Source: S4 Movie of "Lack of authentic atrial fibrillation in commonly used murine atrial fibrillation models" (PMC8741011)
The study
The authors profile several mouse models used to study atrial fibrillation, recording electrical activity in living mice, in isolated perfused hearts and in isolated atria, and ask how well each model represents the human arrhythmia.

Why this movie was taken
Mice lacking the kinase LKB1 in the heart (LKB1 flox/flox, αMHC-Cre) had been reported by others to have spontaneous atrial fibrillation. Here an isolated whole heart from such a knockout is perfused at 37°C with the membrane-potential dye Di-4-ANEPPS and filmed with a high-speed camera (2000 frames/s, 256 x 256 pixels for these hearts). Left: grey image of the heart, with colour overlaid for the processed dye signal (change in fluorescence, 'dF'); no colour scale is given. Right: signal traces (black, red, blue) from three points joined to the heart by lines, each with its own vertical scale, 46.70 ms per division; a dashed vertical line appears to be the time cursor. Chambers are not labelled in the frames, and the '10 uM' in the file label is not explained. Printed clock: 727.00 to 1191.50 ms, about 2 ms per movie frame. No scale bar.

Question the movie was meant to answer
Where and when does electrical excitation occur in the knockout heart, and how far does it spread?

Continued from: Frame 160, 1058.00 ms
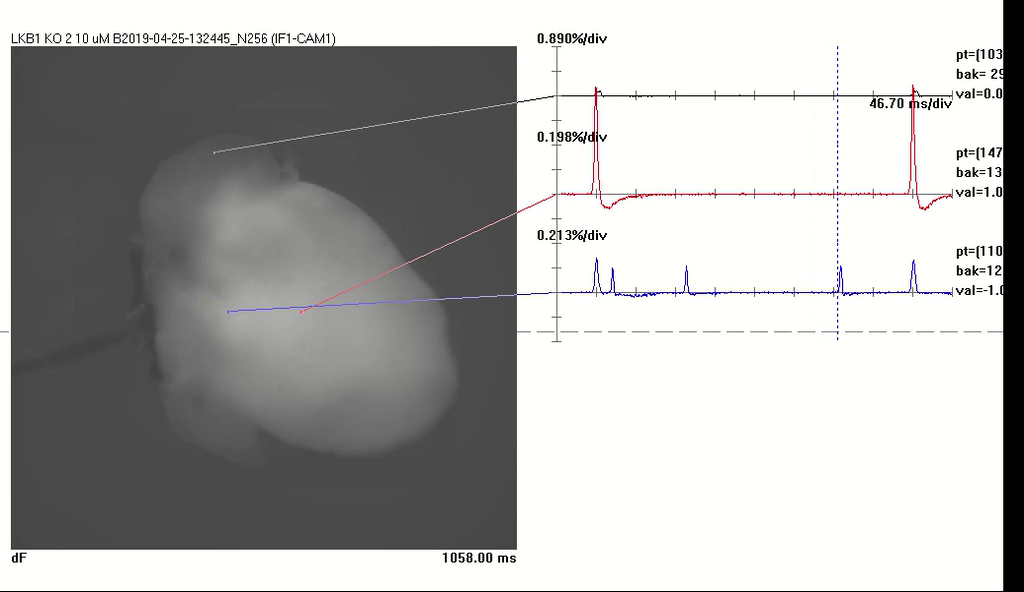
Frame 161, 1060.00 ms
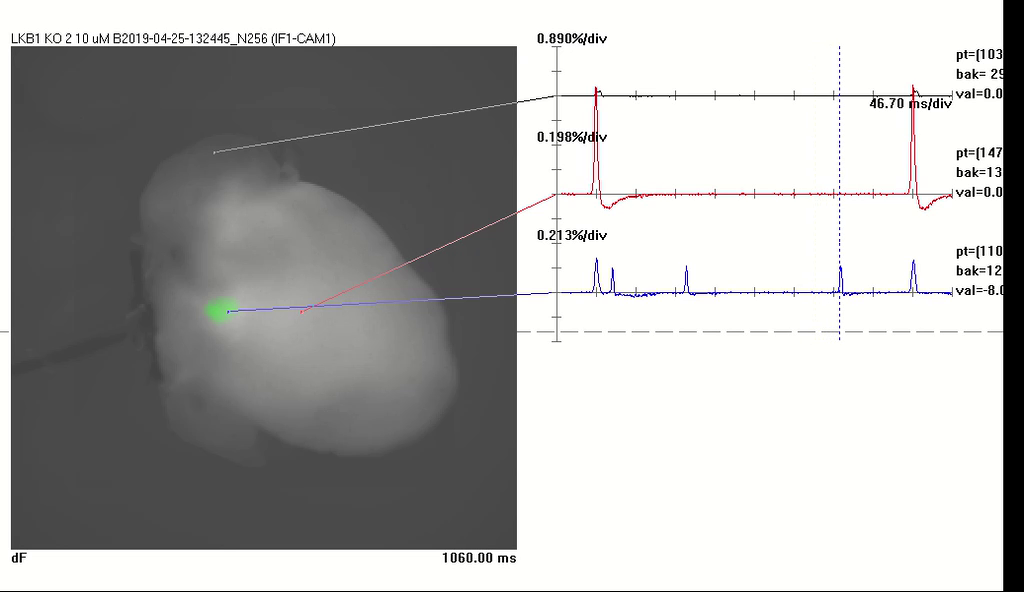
The same small region fires for a third time on its own, after about 180 ms of silence, and the rest of the heart again stays at rest. Between 1058 and 1060 ms, a compact activation spot appears at the site nearer the base, mostly on its basal side, as that trace rises into its spike. The mid-ventricular and upper-lobe traces stay flat.

Nearly 290 ms after the last ventricular beat, the surrounding muscle should be fully excitable, so refractoriness no longer plausibly explains the confinement. Electrical separation does: either atrial tissue insulated by the fibrous ring, or surviving cells too poorly coupled to excite their neighbours. The first visible cells are not identical each time, since the 877 ms firing began slightly toward the upper lobe, but all three share one small region. That points to a fixed source or exit rather than a wandering wave, as fibrillation would tend to produce.

The next ventricular upstroke lies about 83 ms ahead, close to the group's short interval. Delayed conduction could link them, but that is long for mouse AV delay, and the firing near 879 ms produced no such beat, so coincidence is equally possible.

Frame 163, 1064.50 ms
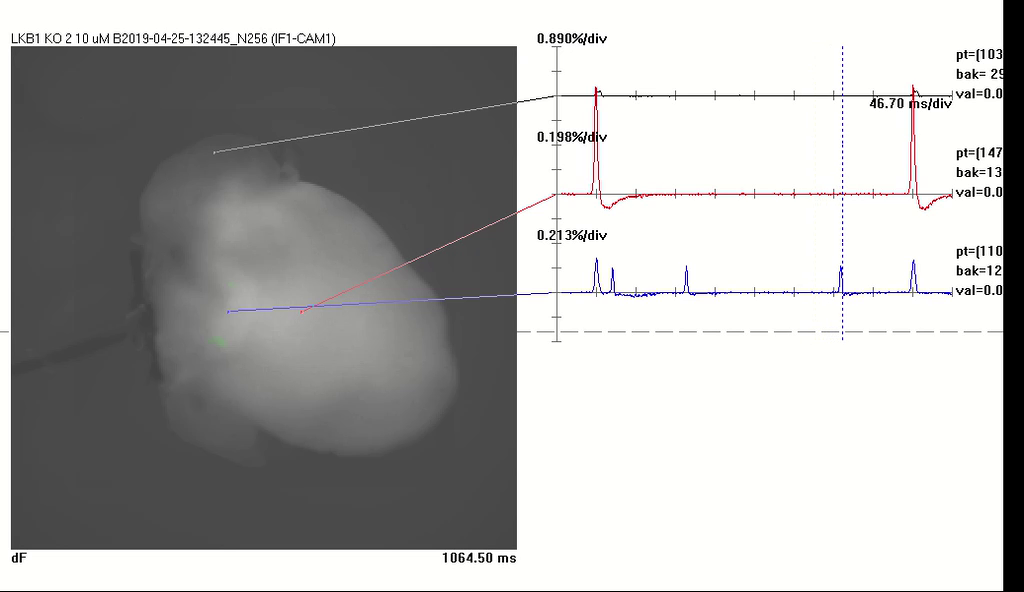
The small group of myocytes completes its third solo firing within about 4 ms, and the excitation travels a little before it dies. Weak activation begins on the basal side of the trace point, becomes a strong, larger spot around the point by 1062 ms, then leaves only faint remnants at its ends by 1064.5 ms, the larger one farther along the base toward the lower basal lobe. The two earlier firings drifted the same way, so the cells probably fire in sequence, passing current through gap junctions along the probable atrioventricular border. The last remnant is weak enough that it could instead be the late edge of one nearly simultaneous patch.

A repeated path along the border modestly favours an atrial edge beside the fibrous ring, with most of its wave hidden or too dim to register. The mid-ventricular and upper-lobe sites stay flat, so any spread still fails to recruit the visible ventricle.

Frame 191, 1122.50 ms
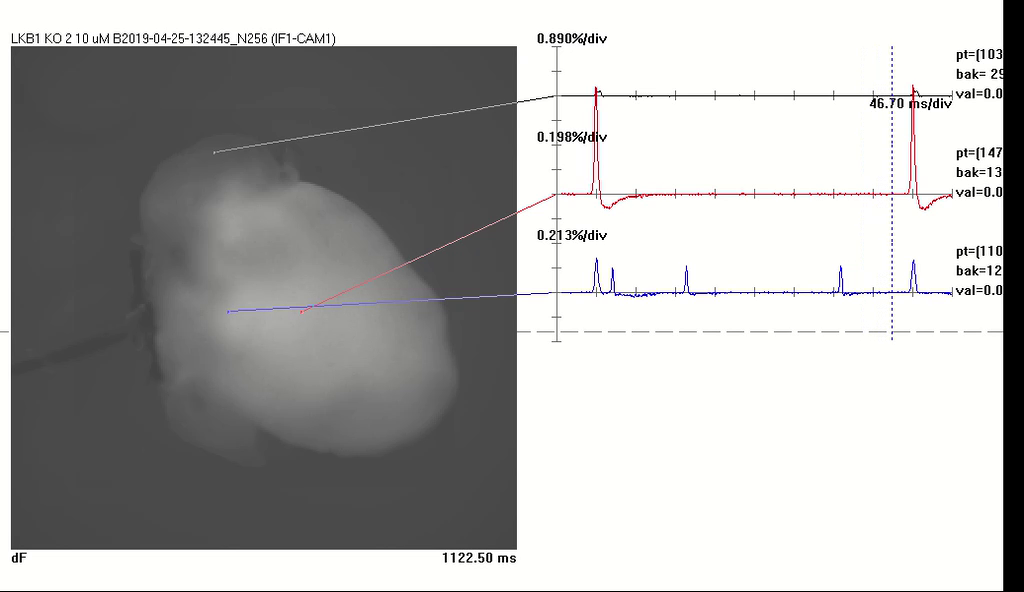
The heart goes quiet again as the small group of myocytes recovers, and its third firing produces no ventricular beat within the usual AV delay. That site's trace dips slightly for roughly 20 ms after its spike before settling. This probably marks repolarization, and the brief time course would suit mouse atrial cells, though filtering could shape it. No activation appears over the ventricle or basal lobes, and the other two traces stay flat.

The ventricle's next upstroke is only about 20 to 25 ms ahead. Had a normally conducted atrial impulse caused it, atrial muscle would probably have fired between about 1087 and 1107 ms, given a PR interval near 47 ms in isolated mouse hearts (PMC10663365). None is visible, although a brief or hidden atrial upstroke could be missed. The beat could instead be a His-Purkinje escape, or a much-delayed response to the firing near 1060 ms. The first ventricular beat cannot settle this, because the recording starts too late to show a firing some 85 ms before it.

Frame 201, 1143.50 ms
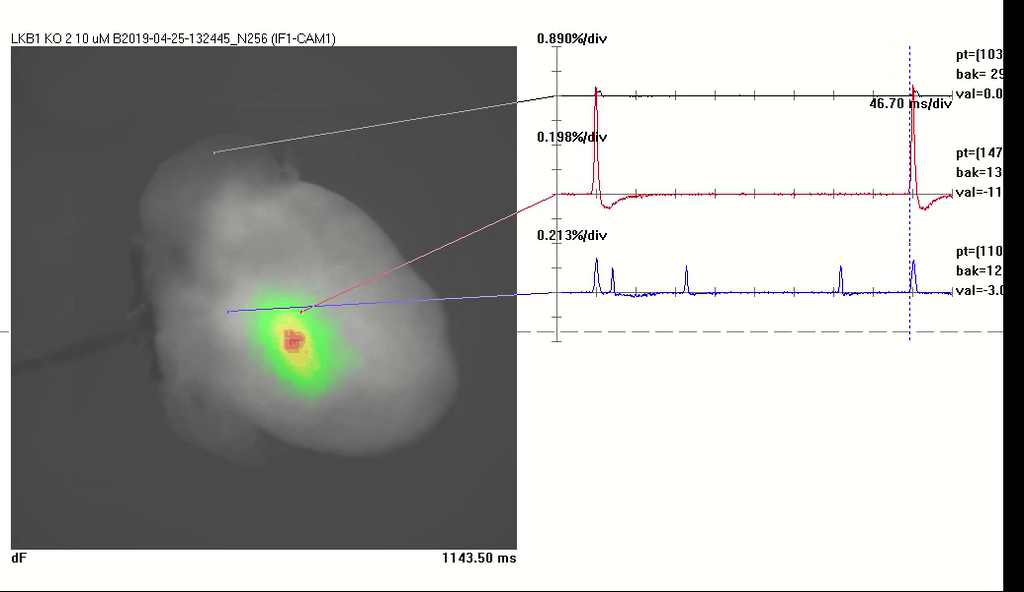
The ventricle starts its second beat, about 375 ms after the first, with excitation surfacing at nearly the same place. The heart is still silent at 1139.5 ms. By 1143.5 ms an oval patch of mid-ventricular myocytes is depolarizing, with the mid-ventricular trace site again at its edge, while the basal lobes and the rest of the ventricle carry no activation. The signal values beside both ventricular traces turn negative as the traces rise, as expected if the display inverts Di-4-ANEPPS, whose long-wavelength fluorescence falls on depolarization.

The repeated starting point indicates a stable entry route or fixed focus, rather than disorganized ventricular firing. A Purkinje breakthrough still fits well, but one ectopic focus would also repeat its site.

No atrial activation preceded this beat within the usual AV delay, and the small group near the base last fired over 80 ms earlier. With such a slow interval, a junctional or His-Purkinje escape rhythm becomes more plausible, though a hidden atrial beat remains possible.

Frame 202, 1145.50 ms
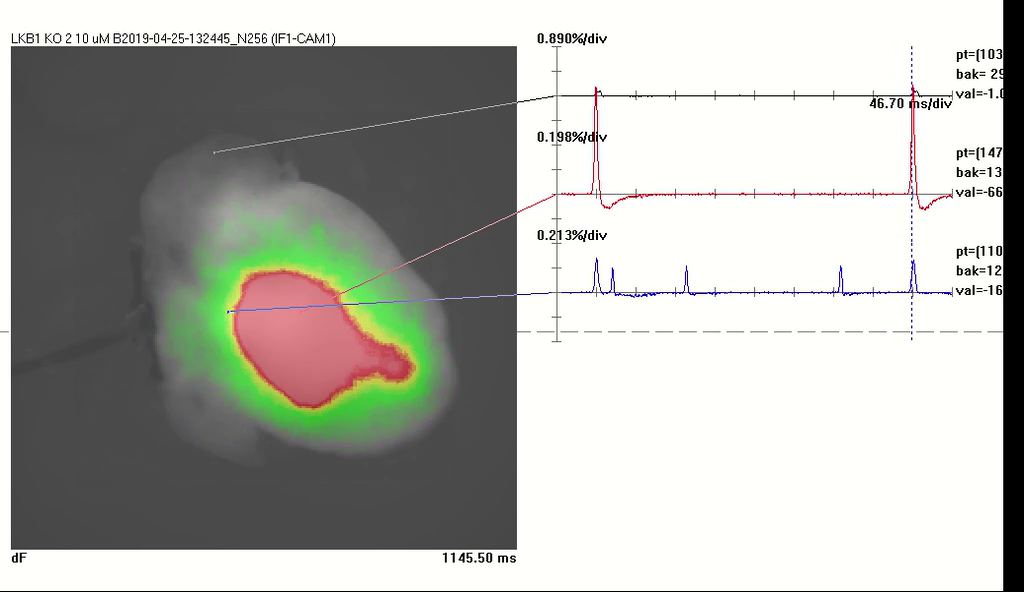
The ventricle repeats its rapid, multi-point activation, so this second beat appears to use the same delivery route as the first. Within 2 ms, strong activation grows from the small mid-ventricular patch to cover much of the visible ventricle, and weaker activation reaches toward the base and most margins. A strong prong extends toward the apex, with a small separate peak at its tip. This strengthens the earlier suggestion of a second breakthrough, where Purkinje fibres excite apical myocytes directly and gap-junction current then joins the two areas.

Spread across this share of the ventricle in 2 ms is probably too fast for cell-to-cell conduction from one patch alone, although a wave rising from deeper muscle could mimic it. The repeated pattern favours a supraventricular, junctional or proximal His-Purkinje origin.

The mid-ventricular site is well inside the strong activation, while the site nearer the base sits at its advancing edge. The upper basal lobe stays without overlay, so no atrial excitation is detected with this beat.

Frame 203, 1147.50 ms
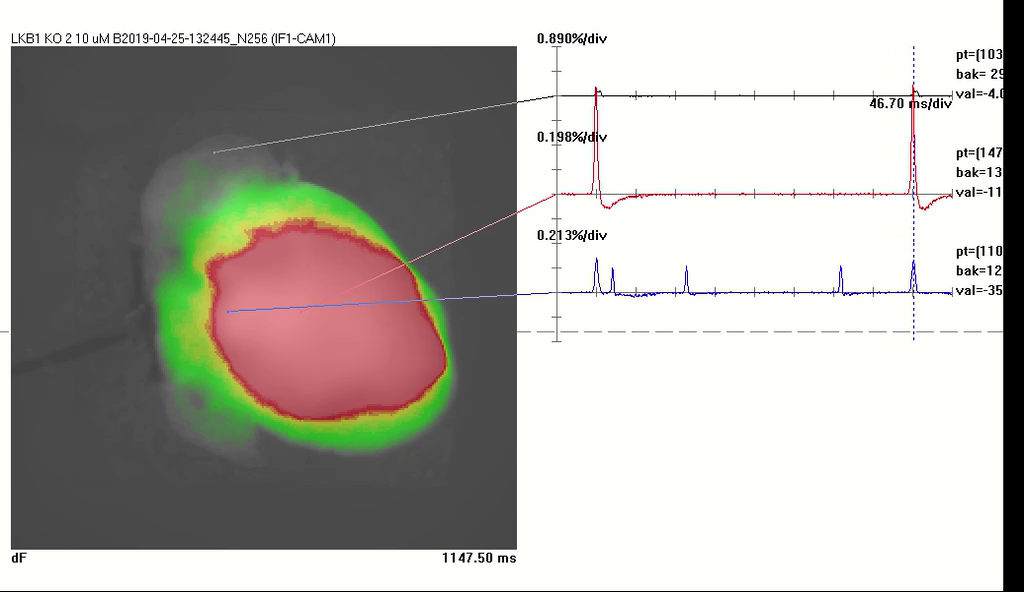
Excitation now engulfs almost the whole visible ventricle, about 4 ms after the first patch appeared. In 2 ms the apical and mid-ventricular areas fuse and strong activation reaches the apical margin, while the base still has a broad rim of weaker signal. Apical muscle therefore leads basal muscle again, as expected when Purkinje fibres deliver the impulse to many ventricular myocytes and gap-junction current fills in between them. The ventricle evidently conducts fast and completely, so the small group's confinement is not explained by ventricular muscle that cannot propagate.

Both ventricular traces are at their peaks, with their sites inside the strong activation.

Weak signal enters both basal lobes only as nearby ventricle fires, and the upper trace is already well into its small deflection. Because that deflection began with the ventricular wave rather than before it or after a conduction delay, scattered ventricular light remains likelier than atrial excitation.

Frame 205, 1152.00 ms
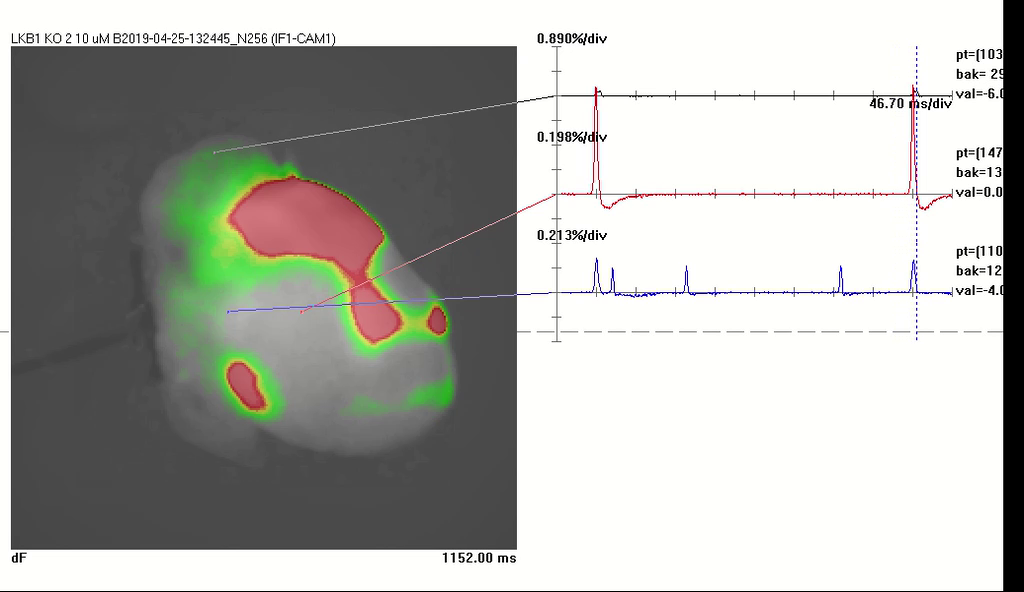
The second ventricular beat finishes in nearly the same order as the first, so the late-firing myocytes also seem to be set by fixed anatomy. By 1149.5 ms strong activation reaches the basal end of one flank, just as a small mid-ventricular area begins to lose its signal. By 1152 ms the mid-ventricle has cleared, leaving that flank, an arm and small island toward the apex, and another island at the opposite basal margin. The same regions lingered at 777 ms, also 8.5 ms after the first patch. A stable Purkinje layout and intact gap-junction coupling would produce this repeat; ventricular fibrillation would not.

The mid-ventricular value is now zero while the flank still fires. If the signal is differentiated, those cells have reached peak voltage rather than rest.

The upper lobe's deflection keeps growing after both ventricular sites decline, tracking the adjacent flank. Scattered ventricular light still explains this best, though late basal muscle beneath the lobe remains possible.

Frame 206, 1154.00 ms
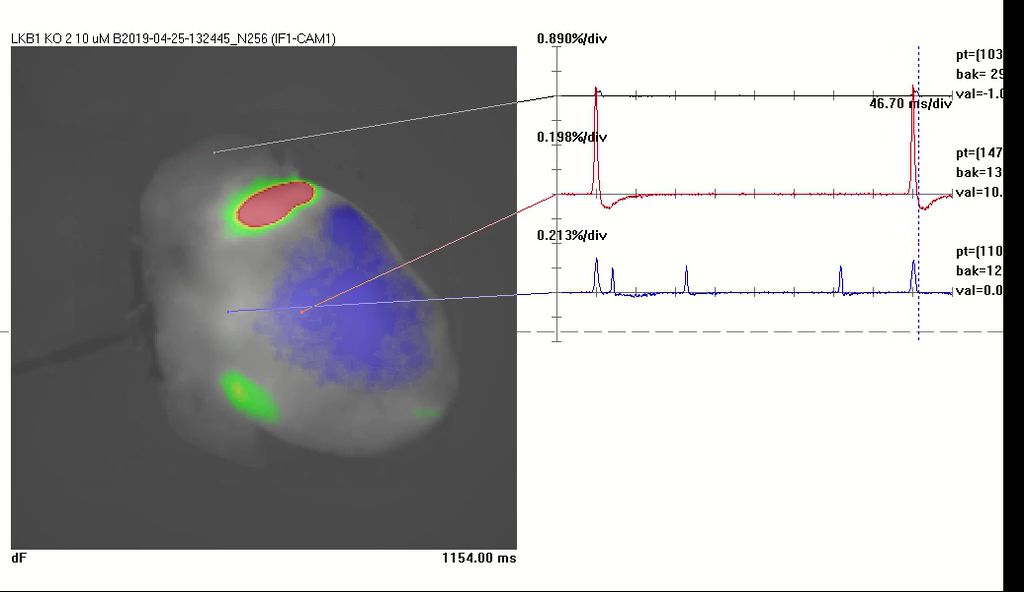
The second ventricular beat ends at the base, as the first did, while the rest of the ventricle leaves its upstroke. By 1154 ms strong activation has shrunk to a basal patch beside the upper lobe, with weaker islands at the opposite basal margin and near the apex. This matches 779 ms, the same 10.5 ms after the first patch.

The opposite-sign signal now covers the mid-ventricle, including the flank muscle and the arm that were still strongly activated 2 ms ago. If differentiated, the signal says these late-firing myocytes passed their peak and began falling almost at once. Rapid transient outward potassium current could do this, though filter rebound would too.

The upper lobe's signal collapses as the adjacent flank clears, supporting scattered ventricular light over atrial firing.

The small group's trace shows no spike in the remaining 37 ms or so, unlike after the first beat, so its firing is not simply triggered by each ventricular beat. A firing one short interval (about 88 ms) after the last would have fallen near 1149 ms, beneath the ventricular upstroke, and could not be seen. Its local rhythm may therefore have continued unseen.

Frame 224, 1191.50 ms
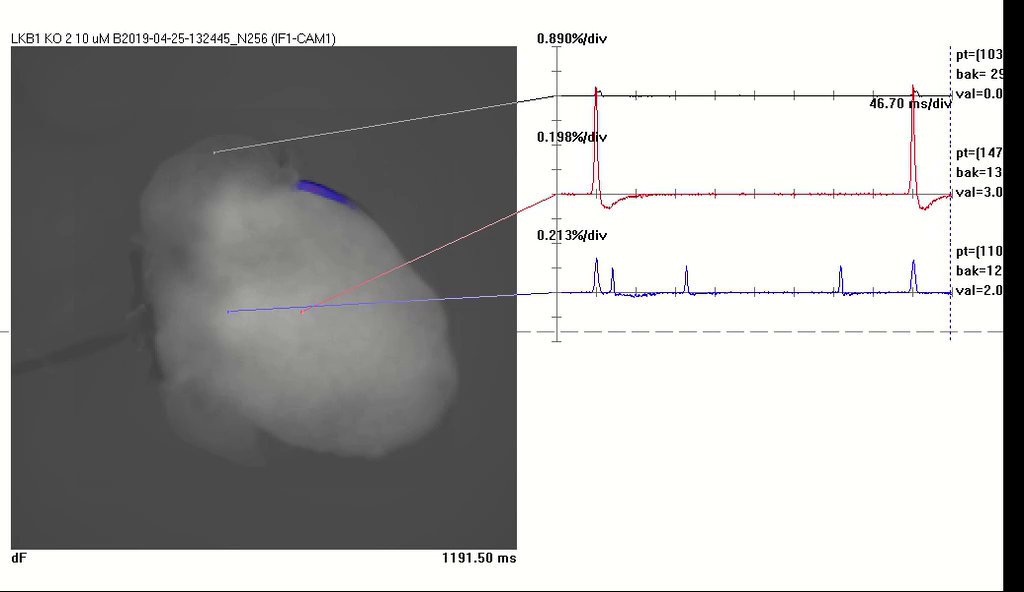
The ventricle recovers from its second beat and relaxes, and the recording ends without another visible excitation. The opposite-sign signal, probably falling voltage, covers most of the mid-ventricle by 1160 ms. It leaves the late-firing flank first, largely by 1166.5 ms, lingers across the early-firing mid-ventricle and toward the base, and is gone by 1185 ms. Recovery therefore does not retrace activation: the myocytes that fired first seem to keep falling longest. Shorter action potentials in later-firing muscle could do this, but a larger signal would also stay above the display threshold longer, and filter rebound could contribute. The first beat cleared in the same order.

A weak activation-sign spot again appears near the apex on the lower margin around 1160 ms, followed by the opposite sign; late-firing muscle or wall movement could cause it. The upper-margin band outlasts the surface signal, vanishes at 1185 ms and reverses by 1191.5 ms, as after the first beat, supporting contraction followed by relaxation.

The small basal group shows no further spike. Overall, this knockout heart shows two broad, organized ventricular beats and three firings confined near the base. No broad atrial wave is ever identified, so these 465 ms neither demonstrate atrial fibrillation nor exclude it in hidden or dim atrial muscle.

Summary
In the heart, myocytes pass excitation through gap junctions, and Purkinje fibres distribute it rapidly through the ventricle. Di-4-ANEPPS reports this voltage change; the brief signals probably mark upstrokes. This LKB1-knockout heart fires two organized ventricular beats, about 375 ms apart. Each surfaces as a mid-ventricular patch (768.5 and 1143.5 ms), covers nearly the whole visible ventricle within 4 ms, and ends at the base about 10 to 12 ms after it began. The matching sequences fit delivery by the His-Purkinje network, though an ectopic beat entering that network remains possible. An opposite-sign signal then appears nearly together over most of the ventricle and fades within about 40 ms. It leaves the late-firing flank first and the early-firing mid-ventricle later, so it does not retrace activation; it probably reflects repolarization, with filtering possibly contributing. The study's control heart shows a similar dip. A band at the upper ventricular margin outlasts it and reverses, as expected from contraction and relaxation.

Between these beats, a small group of cells near the base fires alone at about 791.5, 879 and 1061 ms, each time drifting slightly along the base toward the lower lobe within 2 to 4 ms. Otherwise the visible heart is silent.

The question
The movie answers partly. It is clear for the ventricle: excitation starts mid-ventricle at 768.5 and 1143.5 ms, and spreads across nearly all its visible surface by 772.5 and 1147.5 ms. Three other excitations, at 791.5 to 793.5, 877 to 881 and 1060 to 1064.5 ms, stay near the base and spread only slightly along it. Quiet frames such as 999.5 ms show that they did not trigger prompt ventricular beats.

In the study's control heart, by contrast, a wave crosses the visible atrium within about 10 ms and the ventricle follows about 55 ms after it begins. No such atrial wave is seen here. The chambers are unlabelled, so this movie alone cannot say whether the basal group is atrial or ventricular. A companion recording, whose label suggests the same heart minutes later, shows a similar focal spot that the authors' caption places in the right atrium near the septum and calls independent of the ventricle. Right atrium is therefore the likelier identity. The movie neither demonstrates atrial fibrillation nor excludes it in hidden or dim tissue, and single hearts seen from different angles cannot attribute the pattern to LKB1 loss.

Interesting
1. The basal group's solo firings are about 88 and then 182 ms apart. This near 1:2 ratio could mean a regular pacemaker with one impulse blocked on exit, or chance; a further step of 88 ms would fall under the second ventricular beat and be hidden. Confidence is low with only two intervals. In rats, the atrioventricular ring can pace when separated from the sinus node (PMC6692414), so a sinus or ring source are both candidates. Longer recordings with a local microelectrode, followed by histology of the site, would test rhythm and tissue identity.

2. Both ventricular beats emerge at the same place. The second has no detected atrial activity in the preceding AV-delay window; for the first, the recording may start too late to tell. The slow rate (about 160 per minute, against about 267 in isolated mouse hearts, PMC10663365) suggests AV block with a junctional or His-Purkinje escape rhythm. Confidence is moderate for a fixed entry route, low for escape. Simultaneous atrial, His-bundle and ventricular electrograms, plus atrial pacing, would test this.

3. The basal firings stay confined even about 290 ms after a ventricular beat, when refractoriness is unlikely. Fibrous-ring insulation would explain why an atrial focus spares the ventricle; poor coupling or weak sodium current within the atrium could explain why no wider atrial wave is seen. Confidence is moderate for electrical separation, low for its cause. Pacing the spot, then staining for connexins and collagen in knockout and control hearts, would distinguish these.

